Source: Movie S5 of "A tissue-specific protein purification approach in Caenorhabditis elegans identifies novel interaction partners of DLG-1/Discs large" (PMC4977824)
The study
The authors develop a way to purify protein complexes from chosen tissues of the nematode Caenorhabditis elegans, and then examine some of the proteins found, including a previously uncharacterized one, F32A7.5, which they name MAPH-1.1.

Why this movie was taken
It is one of a set of live recordings of MAPH-1.1 in different tissues; this one is captioned as seam cells (epidermal cells). GFP was inserted at the start of the endogenous maph-1.1 gene by CRISPR/Cas9, so the grey signal reports where the tagged protein is. No other treatment is described. It is a single-panel spinning disc confocal recording of a living animal. The printed clock runs from 00:00 to 02:00, read as minutes:seconds; with 121 frames this is about 1 s per frame. There is no scale bar; the methods give 110 nm per pixel, if the file was not rescaled. The animal's stage and the outlines of individual cells are not marked.

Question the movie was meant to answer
How is the tagged protein distributed inside these cells, and does its distribution change over time, and if so how?

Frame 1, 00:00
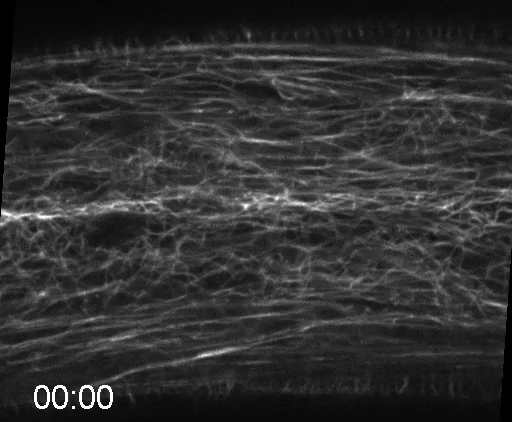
The C. elegans epidermis is a thin sheet under the cuticle. On each flank a row of seam cells runs along the body, bordered by hyp7, a large syncytium that wraps much of the worm. Microtubules here support shape, carry cargo and position nuclei, and proteins bound along them can stabilise or bundle them. In later work this endogenous GFP fusion serves as a microtubule marker: in hyp7 it shows ordered hoops over the muscles and a meshwork on the lateral side, with a less defined mesh in seam cells (PMC7755398). The signal reports protein at native expression, and recording about once per second tests whether the decorated structures stay put or grow, shrink and slide.

At the start, MAPH-1.1 is concentrated on filaments, with weak signal between them, as expected for a protein bound to a polymer, very probably microtubules, although this recording has no tubulin marker. Filaments form a curved, crossing meshwork on the mid-flank and straighter tracks along the body axis, resembling the longitudinal but haphazard bundles of the adult lateral epidermis (PMC7043892). Short transverse stubs at both edges are probably the ends of the hoops, seen where the flank curves away. A dense longitudinal band runs through the middle, perhaps seam cytoplasm or a seam–hyp7 border. Dark gaps probably mark nuclei or organelles. Without cell outlines, I cannot assign each network to seam or hyp7.

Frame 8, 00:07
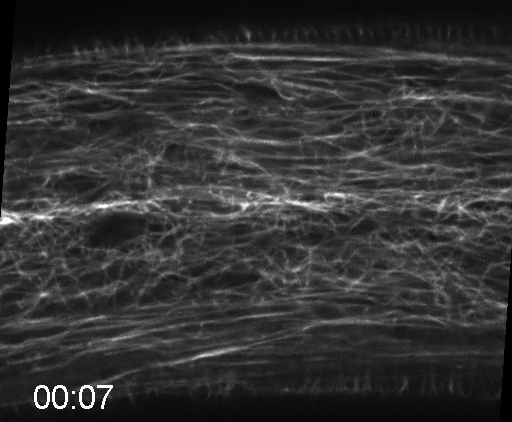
MAPH-1.1 decorates filaments with different mobility. In the meshwork on the mid-flank, thin linking strands bend, shift and cross at new points within seconds, but the main loops beside the large oval gap below the dense band, including a bright hooked strand and an arch farther from the gap, can still be matched after seven seconds. The long bundles along the body axis, including the bright oblique one, change less: over seven seconds the filament pattern correlates at about 0.9 in the outer tracks, 0.8 in the mesh and 0.7 in the dense band. The animal itself does not move, so the change is local.

Motor-driven sliding and buckling, growth and shrinkage of single microtubules, or filaments moving in and out of the optical section could all remodel the mesh. The straight tracks are probably bundled or anchored, which would resist these forces. Inside the dense band, bright stretches also redistribute, and this is the fastest-changing part of the network, suggesting that it contains mobile filaments.

The oval gap holds its place while its rim becomes clearer, consistent with a nucleus or large organelle, although a slight focus change could sharpen it too.

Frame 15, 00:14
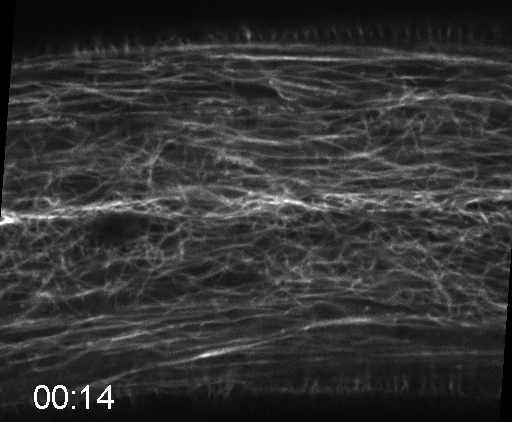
The filaments inside the dense band are loosening, and MAPH-1.1 spreads with them. Right of the band's centre, a bright folded stretch holds until about 00:10, then gives way to several thinner strands enclosing small gaps. A short oblique piece farther right fades over the same few seconds, while the bright straight stretch beside the fold persists to 00:13 and is weaker at 00:14. The band is therefore at least partly an overlap of mobile filaments.

Sliding apart or unbundling would lower the signal locally without losing protein, and fits the shape change better than MAPH-1.1 simply detaching. Depolymerisation or movement out of the optical section remains possible, but just above the band a forked crossing and its axial neighbours stay recognisable, which argues against a field-wide focus shift.

Below the band the mesh keeps rearranging. The oval gap stays in place but its rim blurs again, so its earlier sharpening probably reflected small depth changes or passing filaments.

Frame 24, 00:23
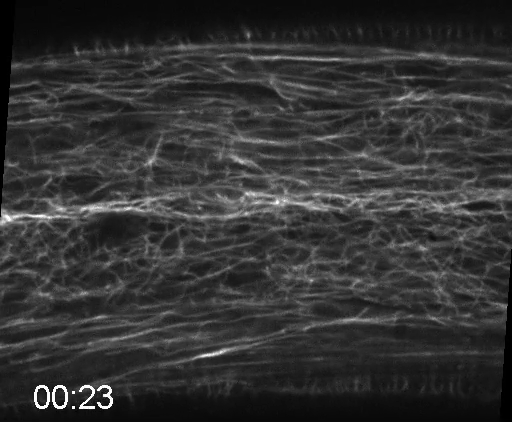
MAPH-1.1-decorated filaments keep rearranging, but some parts of the mesh are held longer than others. Beside the oval gap, two short transverse filaments remain recognisable for all nine seconds while the opening between them becomes clearer; the one farther from the gap stands where the bright hooked strand was at the start. The mesh thus contains persistent elements, perhaps crosslinked or attached to something fixed.

Farther along, a broken oblique strand becomes a longer, straighter line between about 00:18 and 00:22, running above a dark, filament-poor space that has been there from the start. Above the dense band, a short oblique filament straightens by about 00:20 beside a bright node that keeps its place. Tension or sliding could straighten bent filaments; polymer growth, or a new segment entering the optical section, could look the same, and no tip can be followed to decide.

In the dense band, left of its centre, strands now bound more clearly a lens-shaped space that was already faintly outlined, with the lower strand more continuous, so the loosening seen before is not confined to the earlier fold. The long axial bundles largely hold their course.

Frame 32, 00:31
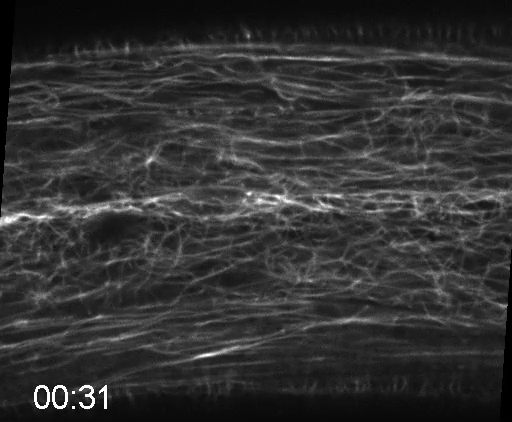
MAPH-1.1-decorated filaments now redistribute most clearly in the dense band. The lens-shaped space left of its centre loses much of its lower boundary: that strand is bright and continuous until about 00:24, an oblique strand crosses toward it around 00:26–00:28, and by 00:30 the middle of the arc has lost about a third of its contrast and is broken, while its end toward the oval gap stays bright. The signal near the band's centre meanwhile gathers into a compact bright patch. Filaments sliding out of one overlap and into another would explain both, but no labelled segment can be followed between the two, so separate local loss and gain remain possible.

Above the band, the short straight filament loosens into two strands by about 00:29 beside its bright node, which keeps its place. Partial unbundling at a held crossing would look like this.

Below the band, the long oblique strand persists and from about 00:27 meets a curved strand leading to the axial tracks. Near the upper axial tracks, a dark gap fringed by a bright curved filament, present since the start, becomes narrower as strands cross it after 00:28. The transverse filaments beside the oval gap and the long axial bundles endure, so mobile and held filaments coexist.

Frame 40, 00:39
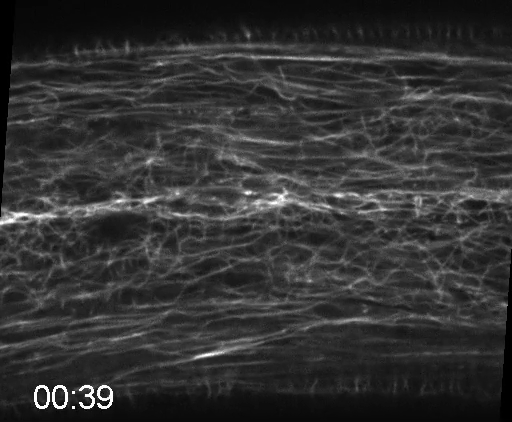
MAPH-1.1-decorated filaments rebuild part of the dense band that had just thinned. The lens-shaped space left of centre regains its lower boundary: broken segments join into a continuous arc by about 00:34, which still stands at 00:39 and runs into the bright patch near the band's centre. The patch stays bright, drawn in around this junction, so simple transfer of filaments between the two places now looks less likely. Filaments sliding or bending back together would explain the rapid recovery; regrowth or return into the optical section remains possible.

Axial tracks deform too. One of the lower tracks lifts from about 00:33 into a rounded hump, roughly 3 µm long and under 1 µm high by 00:36, and is sinking by 00:39. Rise and fall in place fit a flexible filament buckling under compression between held points.

Above the band, the two strands close up again by about 00:34–00:35, then several strands radiate from the same node, as expected of filaments meeting at a crosslink or anchor. Below the band, a looped group of filaments opens by 00:34 into a looser mesh, while the long oblique strand persists. Local reorganisation continues within a lasting framework.

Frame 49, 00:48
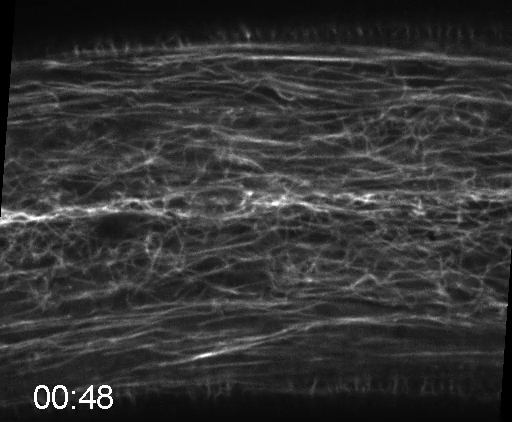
MAPH-1.1-decorated filaments now bend into tight curves, which favours flexible polymers under local forces over growth and shrinkage alone. Beside the oval gap, the nearer of the two transverse strands reorganises into a small ring by about 00:44–00:45, which becomes a narrower loop ending in a bright strand by 00:48; the farther strand stays in place. Farther along below the band, a wavy filament bows into a rounded arch around 00:45–00:46, then sharpens into a peak. Motor-driven sliding against an anchored point could buckle filaments this way, although no motor or anchor is visible and crossing strands could mimic a ring.

Attachments change too. The radiating strands above the band reduce to a mainly oblique one, and the long oblique strand's link to the axial tracks is lost by 00:48. In the dense band, the rebuilt lower arc is brightest as a short segment around 00:42, then its middle thins again, so that junction is repeatedly reworked.

The bright oblique outer bundle keeps its course but separates into two strands along its inner half by about 00:45, so even the outer bundles are not fixed.

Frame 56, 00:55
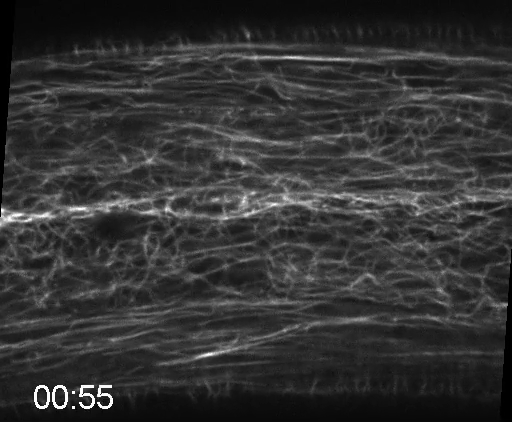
MAPH-1.1-decorated filaments reassemble the lens-shaped outline in the dense band for a second time. Its lower arc strengthens from about 00:52 and by 00:55 runs continuously past the band's centre, where the compact bright patch has dispersed into smoother strands. Because the outline returns to the same place, something fixed, such as anchors or an underlying organelle, may guide the filaments, although labelled strands inside it show that it is not simply an empty, filament-excluding space.

Beside the oval gap, one side of the elongated loop fades to a short stub around 00:52–00:53 while the other stays bright, then the loop is complete again by 00:55. A filament swinging or dipping out of the optical section and back would explain this reversal more simply than rapid disassembly and regrowth.

Below the band, oblique strands form a clear X-shaped crossing around 00:52–00:54, which softens by 00:55. The peaked filament farther along keeps its bend throughout, so some curvature is held for seconds, perhaps by crosslinks. The axial bundles remain in place, the oblique one still split.

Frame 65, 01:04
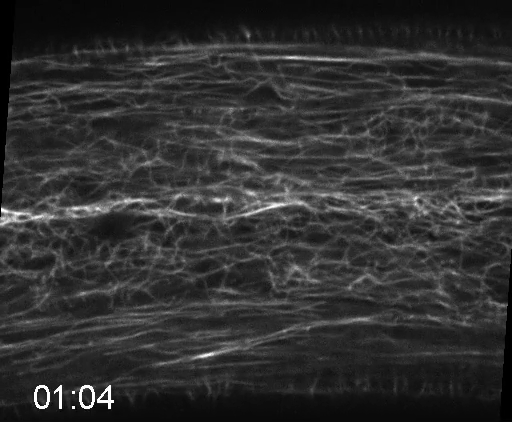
MAPH-1.1-decorated filaments pull the lower arc of the lens-shaped outline into a shallow V. The arc is smooth until about 00:58, although a short transverse strand already crosses the lens to its lowest point. By 01:00 the arc kinks there, the side toward the band's centre becomes straighter and brighter, and the other side thins. The strand and kink last to 01:04, as if a crosslink or crossing filament holds the arc there. Tension or added overlap could straighten and brighten that side, though force is not measured and recruitment of more MAPH-1.1 is possible.

The loop beside the oval gap loses its outline by about 01:00 and does not re-form, whereas the peaked filament farther along still keeps its bend, now for over 15 seconds, which strengthens the case for local anchoring.

Near the upper axial tracks, the dark gap present since the start, recently narrowed by crossing strands, opens again about twofold by 01:00, with filaments draped over it as a tent. Its lasting place fits an excluded organelle beneath them. Just above the dense band, a long smooth axial strand partly breaks into separate pieces, so not every axial filament is stable.

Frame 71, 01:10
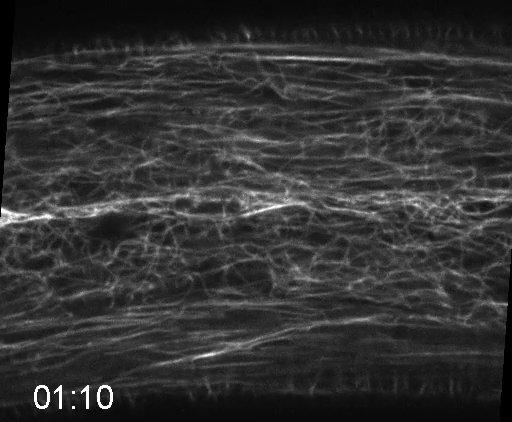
MAPH-1.1-decorated filaments relax some of their held bends, so those attachments are probably temporary. In the dense band, the V in the lens-shaped outline flattens into a shallow arc by 01:10. The transverse strand at its lowest point weakens but is still present at 01:09–01:10, and the bright straight side dims next to the old kink. Release of tension or sliding at a crossing would explain this, and the strand need not detach. Farther along below the band, the peaked filament flattens after about 01:07, ending a bend that lasted roughly 20 seconds.

New curvature appears as old bends relax. Below the lens, strands bow into a rounded roof and side wall between about 01:07 and 01:10 around the dark space that has lain there since the start, consistent with buckling or with filaments bending round something that excludes them. Along the upper edge, a strand of the outermost bundle sags into a small U.

The tent near the upper axial tracks narrows by about a quarter, but its gap stays as dark and in the same place, so an organelle there remains possible. The oval gap and brightest outer bundles persist.

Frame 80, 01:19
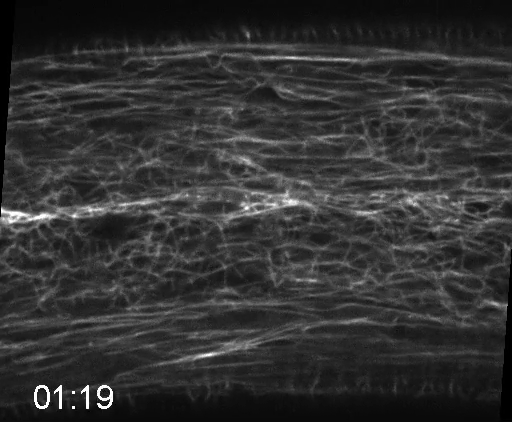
MAPH-1.1-decorated filaments re-form the kink in the lens-shaped outline, so its relaxation was brief. The transverse strand at the arc's lowest point becomes a longer, clearer line reaching into the mesh below by about 01:12. From about 01:16 the arc's two sides converge on it as a Y-shaped junction that remains at 01:19. Repeated bending at one place fits a recurrent crosslink or crossing filament there, perhaps under tension.

The bright straight side of the arc meanwhile dims and thins, while compact bright spots and short strands accumulate just above it, near the band's centre, from about 01:12. Filaments leaving one overlap for another would explain both, though local MAPH-1.1 loss and gain remain possible.

Along the upper edge, the sagging strand deepens by 01:15 into a U more than 1 µm deep, hanging from the outer bundle, and holds that shape to 01:19. Slack fed in between two held points would produce this, so parts of the outer bundles buckle too. In the mesh, the roof and side wall around the dark space stay in place, and the tent near the upper axial tracks still covers its gap; both lasting spaces could be organelles. The bright core of the oblique bundle persists.

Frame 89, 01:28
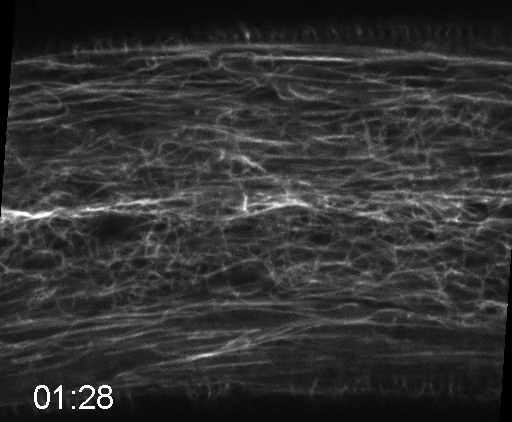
MAPH-1.1-decorated filaments loosen again in the bright oblique outer bundle. Its strands had drawn together by about 01:15, but by 01:26–01:28 the bright stretch is shorter and separate strands fork from it on the same course. Partial unbundling or sliding would explain this, so bundling probably slows remodelling rather than preventing it.

In the dense band, the scattered spots beside the lens-shaped outline gather by about 01:24–01:26 into a short transverse bar, sharp and bright at 01:28, while the Y-shaped junction fades. Filaments overlapping or turning across the band could make the bar, though local MAPH-1.1 recruitment would look similar; its origin cannot be traced. The band's tangled bright end, near the oval gap, also draws into a smoother line by about 01:24, suggesting that strands come into alignment there.

Below the band, a filament curves around a rounded space near the oval gap from about 01:25. Among the upper axial tracks, a filament turns back on itself in a smooth hairpin from about 01:24, and the U at the upper edge persists, so strong bends can be held for seconds. The tent's dark gap keeps its place, bounded by the same curved filament.

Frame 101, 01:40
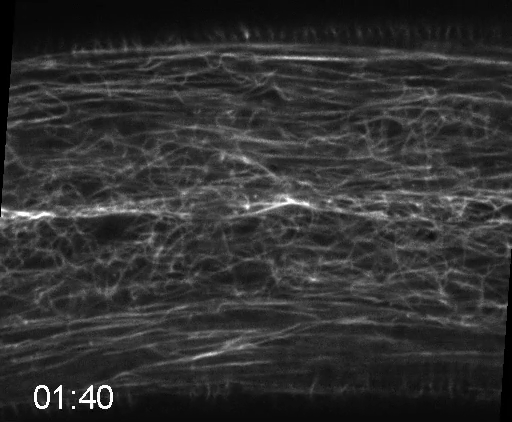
MAPH-1.1-decorated filaments draw together near the centre of the dense band. Two strands beside the former transverse bar sharpen from about 01:34 and meet at a bright, narrow apex by 01:38–01:40. The oblique strand above the band straightens and reaches toward the same apex around 01:34–01:36, then stops short of it again. Brief reach and withdrawal with straightening favour an existing filament swinging into the section over lasting polymer growth. Convergence on one point fits overlap or crosslinking there, perhaps under tension.

The transverse bar shrinks to a small spot by 01:40, so it was a transient arrangement, either rotating out of view or coming apart. The middle of the lens-shaped outline's lower arc, already weak, leaves a clear break by about 01:33.

Below the band, the roof over the dark space straightens around 01:34–01:37, then arches again by 01:40, while the space stays. In the lower axial tracks, a step-like kink forms by about 01:35 and holds. Near the upper axial tracks, filaments fold into small peaks beside the tent's gap, again favouring a recurrent local constraint. The oblique outer bundle keeps its course but remains forked.

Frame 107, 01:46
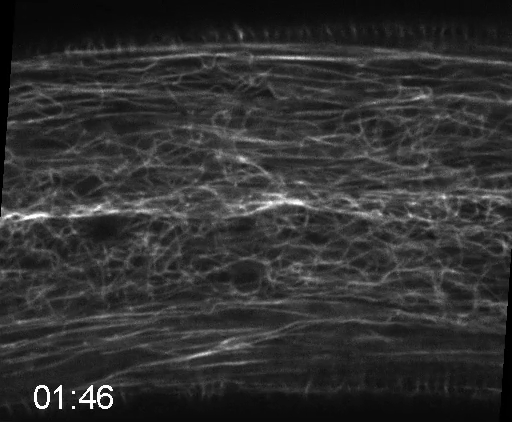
MAPH-1.1-decorated filaments now enclose most of the rounded dark space in the mesh below the band's centre. Its roof is already arched at 01:40; by 01:46 the lower rim is bright and joins the side wall, leaving mainly one side open. Because this space has kept its place while different filaments frame it, an organelle or vesicle that excludes them would explain it better than chance crossings, but no membrane marker confirms this.

From about 01:42 the whole flank also begins to slide along the body axis, by roughly 0.5 µm at 01:46, with tracks, band and mesh moving together. The animal itself is moving, so displacement alone no longer reports filament sliding.

At the band's centre, the narrow apex flattens into a blunter bright stretch as strands beside it spread. The oblique strand above bows into a curve while its end stays short of the band. Slackening or compression fits this better than continued tension. The spot left by the transverse bar weakens by about 01:44.

Among the lower axial tracks, the step-like kink persists, and the oblique outer bundle remains forked.

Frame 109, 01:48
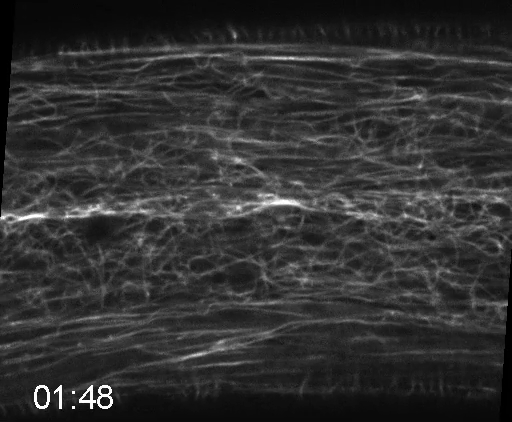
The animal shifts, carrying the whole MAPH-1.1 network along the body axis: tracks, band and mesh all move the same way at about 0.3 µm/s, reaching about 1 µm since 01:42. A small movement of the body would do this; it is not filaments sliding through the cell. Relative to the rest of the flank, local patterns still change.

MAPH-1.1-decorated filaments draw into a tighter, smoother bundle at the centre of the dense band. The strands that formed a blunt, uneven stretch at 01:46 merge into one bright, gently arched segment by 01:48, while finer strands and small spots remain beside it. Sliding or zippering into closer overlap would brighten the segment this quickly, although added MAPH-1.1 or a slight depth change during the movement could too. The oblique strand from above still ends short of the bundle.

Below the band, the rounded space moves with the flank and keeps its dark interior, lower rim and side wall, while its roof runs on into a longer oblique strand. Keeping its shape through the movement favours a real structure there. The outer axial bundles keep their courses, and the U at the upper edge is carried along unchanged.

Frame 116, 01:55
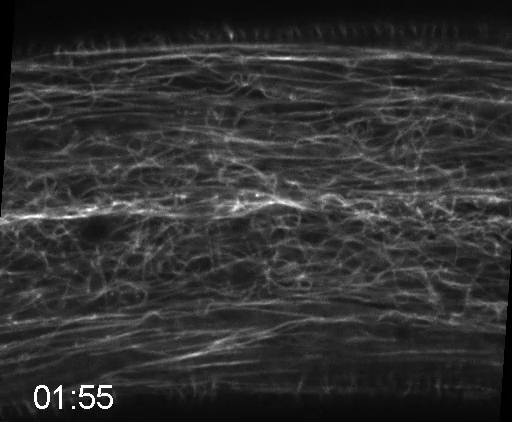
MAPH-1.1-decorated filaments buckle again within an axial track. Among the lower tracks, a nearly straight strand lifts into a small peak by about 01:53, then rounds into a hump that stands at 01:55, while the older step-like kink nearby persists. A flexible filament compressed between held points would bend this way, so alignment with the tracks does not prevent local deformation. The hump follows the flank's slide, which slows almost to a stop after about 01:51, so body movement may have contributed.

The upper tracks change as well: the deep U at the upper edge flattens by about 01:53, while beside the tent's gap several neighbouring filaments carry small parallel folds.

At the centre of the dense band, the smooth bundle of 01:48 loosens again. Its bright segment narrows to an apex from which strands fan out, and a strand from above reaches it more clearly by 01:55. This return favours a recurrent crossing or crosslink over stable bundling. The band's end near the oval gap smooths into a longer line.

The rounded space in the mesh loses its lower rim after about 01:52, while its roof persists and its interior stays dark.

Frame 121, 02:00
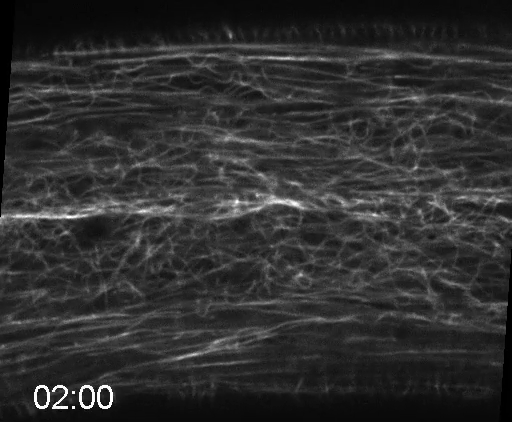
MAPH-1.1-decorated filaments release the new hump in the lower axial track: it shrinks from 01:56 and is nearly straight by 01:59–02:00. The older step-like kink nearby folds into a small hanging loop by about 01:57 and stays. Compression shifting along a flexible filament could link the two, but I cannot show that they lie on one strand. Beside the upper gap, parallel folds remain in neighbouring tracks. The flank itself is now still.

In the mesh, a ring closes around 01:56–01:58 and opens by 02:00, while the rounded arch beside it sharpens into a peak. Strands below the oval gap line up into a longer oblique line, by sliding or straightening. At the dense band's centre, the apex becomes blunter again but stays put.

Over two minutes, MAPH-1.1 stays on filaments while the filaments bend, cross and regroup within seconds, fastest in the band and mesh and slower in the outer bundles, around spaces and crossings that last much longer. This fits a microtubule-associated protein on a mobile network. Neither exchange of MAPH-1.1 on the filaments nor the force moving them can be read from this movie, and seam and hyp7 networks remain unseparated.

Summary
In the worm's epidermis, MAPH-1.1 decorates a network of filaments, very probably microtubules, while little signal lies between them. The network combines straight bundles along the body axis, a curved mesh on the mid-flank and a dense longitudinal band. Strands rearrange within seconds on a longer-lasting framework: after 30 seconds the pattern still correlates at about 0.8 in the outer tracks, 0.6 in the mesh and 0.5 in the band. Strands in the band separate and rejoin: its lens-shaped outline thins by 00:31, recovers by 00:39 and again by 00:55, kinks at 01:04 and 01:19, and breaks by about 01:33. From 01:38 strands meet at an apex near the band's centre, which blunts, smooths and partly re-forms by 01:55. In the mesh, arches and loops form and collapse, some lasting about 20 seconds. Axial tracks deform too: humps rise and sink in the lower tracks (00:33–00:41, 01:53–02:00), the bright oblique bundle splits by 00:45, closes and forks again by 01:28, and a U hangs from the upper edge for about 40 seconds. Between about 01:42 and 01:51 the whole flank slides about 1.2 µm along the body axis. Motor-driven sliding and buckling between temporary attachments would explain much of the local change, but growth, shrinkage and passage through the optical section remain possible.

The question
MAPH-1.1 lies mainly along filaments throughout, with no visible switch to a diffuse pool or another compartment (compare 00:00, 01:04 and 02:00). Its distribution does change: local patterns shift within seconds, especially in the band (00:31, 01:04, 01:40) and mesh, while the overall arrangement of axial bundles, band and mesh lasts. The late slide is movement of the animal, not of filaments. The movie answers clearly for filamentous localisation and its local change, but only partly for seam cells, because cell borders are unmarked. It does not show filament identity, although others use this fusion as a microtubule marker (PMC7755398), nor the cause of movement. It cannot show exchange either; in the authors' separate hypodermis FRAP movie, the bleached signal regains about two thirds of its loss within 100 s, so local gain or loss of protein could also contribute here.

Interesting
First, filaments repeatedly kink or meet at similar places, as at the lens-shaped outline (01:04, 01:19) and band centre (01:40, 01:55), and several dark spaces (the oval gap, one near the upper tracks, one in the mesh) keep their places while the filaments framing them change. Temporary crosslinks and excluded organelles could explain this. The recurrence is visible; anchoring and organelles are guesses. Imaging tubulin with junction, organelle and membrane markers, in rapid z-stacks, would test it.

Second, outer bundles remodel more slowly than the mesh, yet they split, rejoin and buckle. Crosslinking may slow remodelling without preventing it. I am fairly confident of the contrast, less of its cause. In adult epidermis growing microtubule tips advance at about 0.26 µm/s (PMC7043892). Tracking filaments and tips, with and without MAPH-1.1 or candidate motors, would separate bundling, sliding and growth.

Third, short transverse stubs recur along both flank edges throughout. They are probably the ends of the circumferential microtubule bundles that hyp7 forms over the muscles, described with this same fusion (PMC7755398) and organised separately from the axial tracks. Their presence is clear, their identity here an inference. Rotating the animal and co-imaging tubulin with hemidesmosome and cuticle markers would confirm it.

